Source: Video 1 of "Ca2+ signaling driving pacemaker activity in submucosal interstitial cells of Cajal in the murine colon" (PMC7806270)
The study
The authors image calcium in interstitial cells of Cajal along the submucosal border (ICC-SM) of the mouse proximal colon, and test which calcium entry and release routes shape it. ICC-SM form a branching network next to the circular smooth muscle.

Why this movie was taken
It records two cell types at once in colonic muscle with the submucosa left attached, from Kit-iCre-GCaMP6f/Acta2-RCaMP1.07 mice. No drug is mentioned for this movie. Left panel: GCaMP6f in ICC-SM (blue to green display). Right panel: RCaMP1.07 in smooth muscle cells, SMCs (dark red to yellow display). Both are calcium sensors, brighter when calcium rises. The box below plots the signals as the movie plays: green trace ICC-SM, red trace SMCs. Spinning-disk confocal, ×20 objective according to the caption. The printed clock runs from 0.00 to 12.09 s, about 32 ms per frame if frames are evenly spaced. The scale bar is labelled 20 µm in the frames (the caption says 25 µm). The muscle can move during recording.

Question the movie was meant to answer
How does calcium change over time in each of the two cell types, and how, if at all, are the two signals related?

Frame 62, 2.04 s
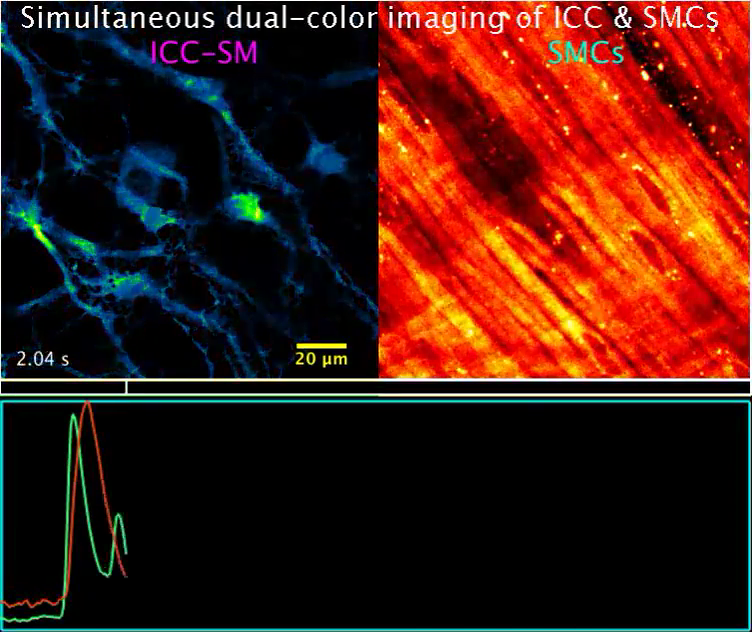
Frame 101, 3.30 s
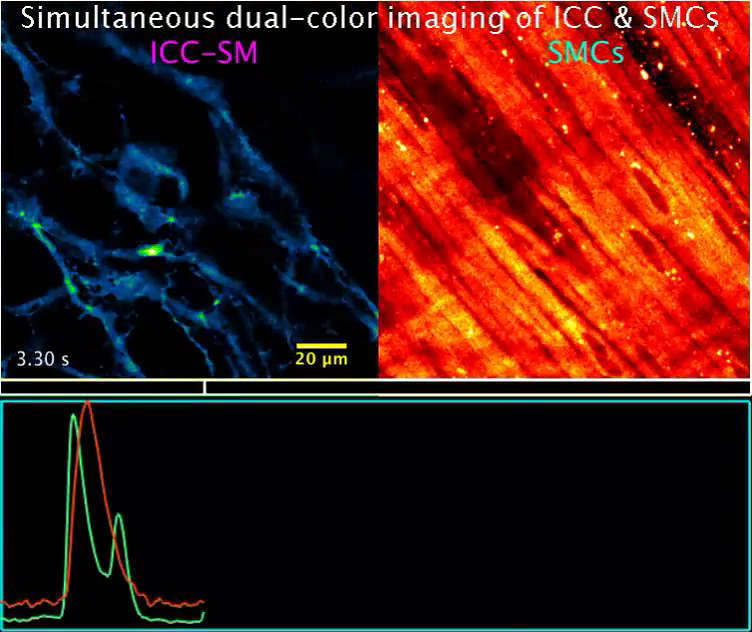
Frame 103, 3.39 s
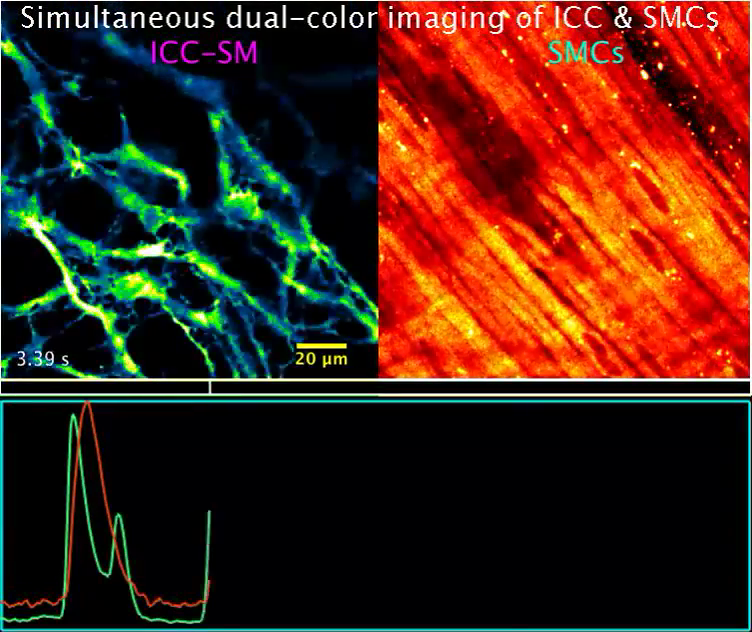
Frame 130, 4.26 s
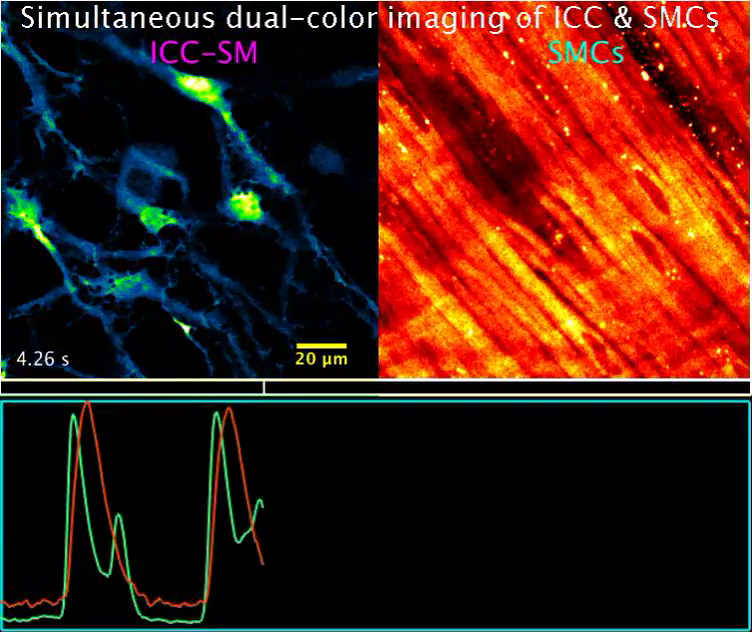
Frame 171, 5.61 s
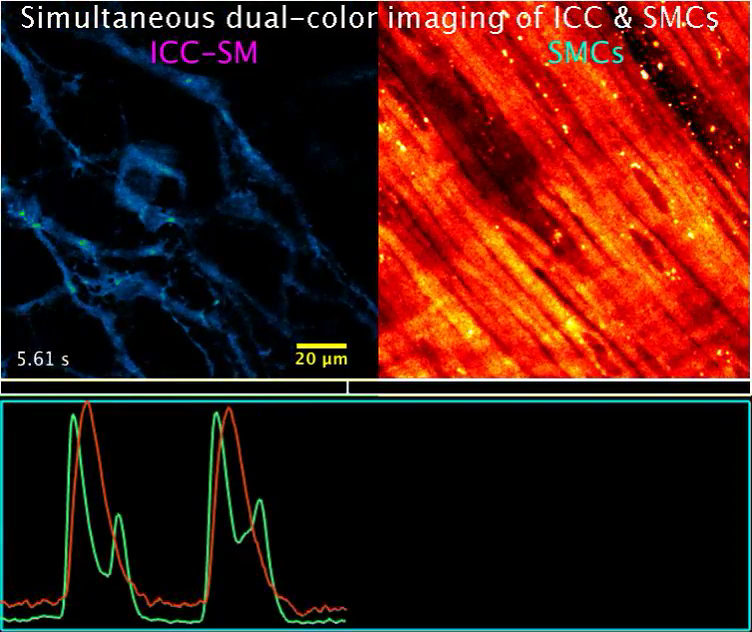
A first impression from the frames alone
The right-hand cell's second firing tracks the tissue movement in both timing and size. Seen: the cell re-fires as the tissue is displaced, peaking near 1.9, 4.2, 8.6 and 11.15 s. The slides are largest near 1.6-1.8, 4.0-4.1, 8.55 and 10.95-11.04 s. The noted slides of about 0.6, 0.7, slightly under 0.7, 0.8 and 1.0 µm broadly follow the second-peak heights. The strong re-firing is missing in cycle 3, which has one of the smallest slides, and is largest in cycles 4 and 5, which have the largest. Inference: muscle shortening may feed back mechanically on this ICC-SM cell, through stretch-sensitive entry or contact with moving muscle. The signal would then run from muscle to ICC as well as from ICC to muscle. Alternatives are movement changing the cell's focus, or a spared-store mechanism that happens to covary. Only five cycles and one cell are available.

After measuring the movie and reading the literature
Pacemaker cell's second firing only loosely follows movement
One gut pacemaker cell fires a second time in four of five cycles, near the peak of tissue sliding, but the size of that firing does not reliably follow the movement, and repeated calcium release within one wave is already described by the authors.

What is untested comes first: no experiment here blocks contraction, stretches the tissue or labels the ICC with a calcium-insensitive dye, so cause cannot be settled. The claim that the second firing scales with movement was tested and is not supported.

ICC-SM are pacemakers. Their calcium wave depolarises the adjoining muscle, which then shortens. The first reader saw one cell fire again as the tissue slid, and proposed that muscle talks back.

The second firing is real in that cell: 4 of 5 cycles, re-rising 29 to 41% of peak, with only a shoulder in cycle 3. In each of the four it begins at discrete spots in the soma and spreads, as calcium release does. The sliding is real too, 0.57 to 1.09 um, by registration checked on synthetic shifts. The last firing peaks 0 to 0.16 s after maximal displacement.

Tracking in size fails. Over five cycles r is 0.59 to 0.74, p 0.13 to 0.31, and falls to between -0.14 and 0.55 without cycle 3. In timing, a fixed delay after the cell's own first peak does as well (SD 0.052 s against 0.077 s, n = 4).

Mechanical feedback is further weakened because tissue near the cell shortens rather than lengthens in 5 of 5 cycles, the left ICC region never re-fires (0 of 5) although left-hand muscle slides as far or farther, and in Figure 2E one second peak precedes the displacement peak. In its favour, the failing cycle has the least displacement and strain.

The ordinary reading is repeat calcium release during the wave. The authors state that sites can fire more than once within a wave and that late transients depend on release, being blocked by ryanodine and xestospongin C. Against it: strong repeated re-firing belongs to this cell alone. Of seven other regions, two reach 15% re-rise in any cycle, cycle 3 events elsewhere are small and local, and Video 2, with frame shifts under about 0.7 px, shows only weak re-rises in 3 of 4 waves. Figure 6K shows few sites firing after 0.5 s. I therefore put this explanation at about 70%, feedback at about 10%.

Figure 2E already plots the double peak beside displacement for this cell, without discussion in the passages read. What remains is a coincidence in one cell, four events, worth testing with myosin blocked over many cycles.

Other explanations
1. Muscle-to-ICC mechanical feedback: about 10%. For: movement onset precedes the last peak in 4 of 4; the failing cycle has the least displacement (0.57 um) and least local axial strain (-0.89% against -1.48 to -1.96%; strain against re-rise r = 0.81, p = 0.15). Against: size relation not significant and lost without cycle 3; local strain is shortening in 5 of 5 cycles, not lengthening; the left-hand smooth-muscle tissue slides 0.73 to 1.58 um yet the left ICC region re-fires in 0 of 5 cycles; in Fig. 2E, same cell, one second peak comes about 0.2 s after and another about 0.27 s before the displacement peak, at nearly equal displacement (read by eye). The left cell may simply differ in type or coupling, so this is not decisive.
2. Common cause (slow-wave strength or duration sets both contraction and re-firing): about 10%. For: cycle 3 has the least SMC area (50.6 against 67.9 to 74.7) and width (0.46 against 0.53 to 0.56 s); SMC area against re-rise r = 0.87, p = 0.20. Against: without cycle 3 that r is -0.98; ICC wave width is not shorter in cycle 3 (0.59 s, range 0.59 to 0.63).
3. Store depletion after a large first release suppressing the second: about 8%, overlaps with the best explanation. For: cycle 3 has the largest first peak (367). Against: p = 0.26/0.13; r = -0.07 for re-rise without cycle 3.
4. Focus or motion artefact: about 2%. Against: spot-like onset and spread; SMC puncta contrast 45.9 to 48.5 at displaced times against 47.3 to 50.7 at the rest times sampled; cell falls to 30% while tissue is still displaced 0.41 to 0.73 um; neighbours dim as it brightens. No calcium-insensitive ICC label, so not formally excluded.

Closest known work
Nearest: PMC7806270 (the source, opened). Same: same cell and field, double peaks plotted beside displacement (Fig. 2E), repeat firing of sites within a wave stated, late transients attributed to store release. Left as new: only the possible near-coincidence of this one soma's second peak with maximal displacement, 4 events, cause untested.
PMC7093646 (opened in passages): ICC-MY calcium transients come in clusters of sites firing asynchronously in a ~1 s window, sustaining the slow-wave plateau. Differs: other ICC type, no movement.
PMC9437298 (review, opened in passages): ICC associated with myogenic stretch responses; cites Won et al. 2005 on the stomach (not opened). Differs: imposed stretch, not a contraction-locked second firing.
PMC12373395 (ICC and muscle organoid; seen in search 33, not opened).

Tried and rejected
Displacement size as predictor (p 0.13 to 0.31). Sliding rate as driver (too early). Lengthening of the cell (local strain is shortening in 5 of 5). Focus artefact. Timing regularity as a discriminator: SD 0.052 against 0.077 s, n = 4, too few to decide. My own earlier reading that re-firing is widespread: at region level it is not. 'Square' cell as an unresponsive focus control failed, it responds. Trace digitisation unusable; failed scripts 5, 7, 9 replaced by 8 and 11. Searches 26 to 30, 33, 34 showed no paper on contraction-locked second firing in ICC-SM in the titles and openings returned.

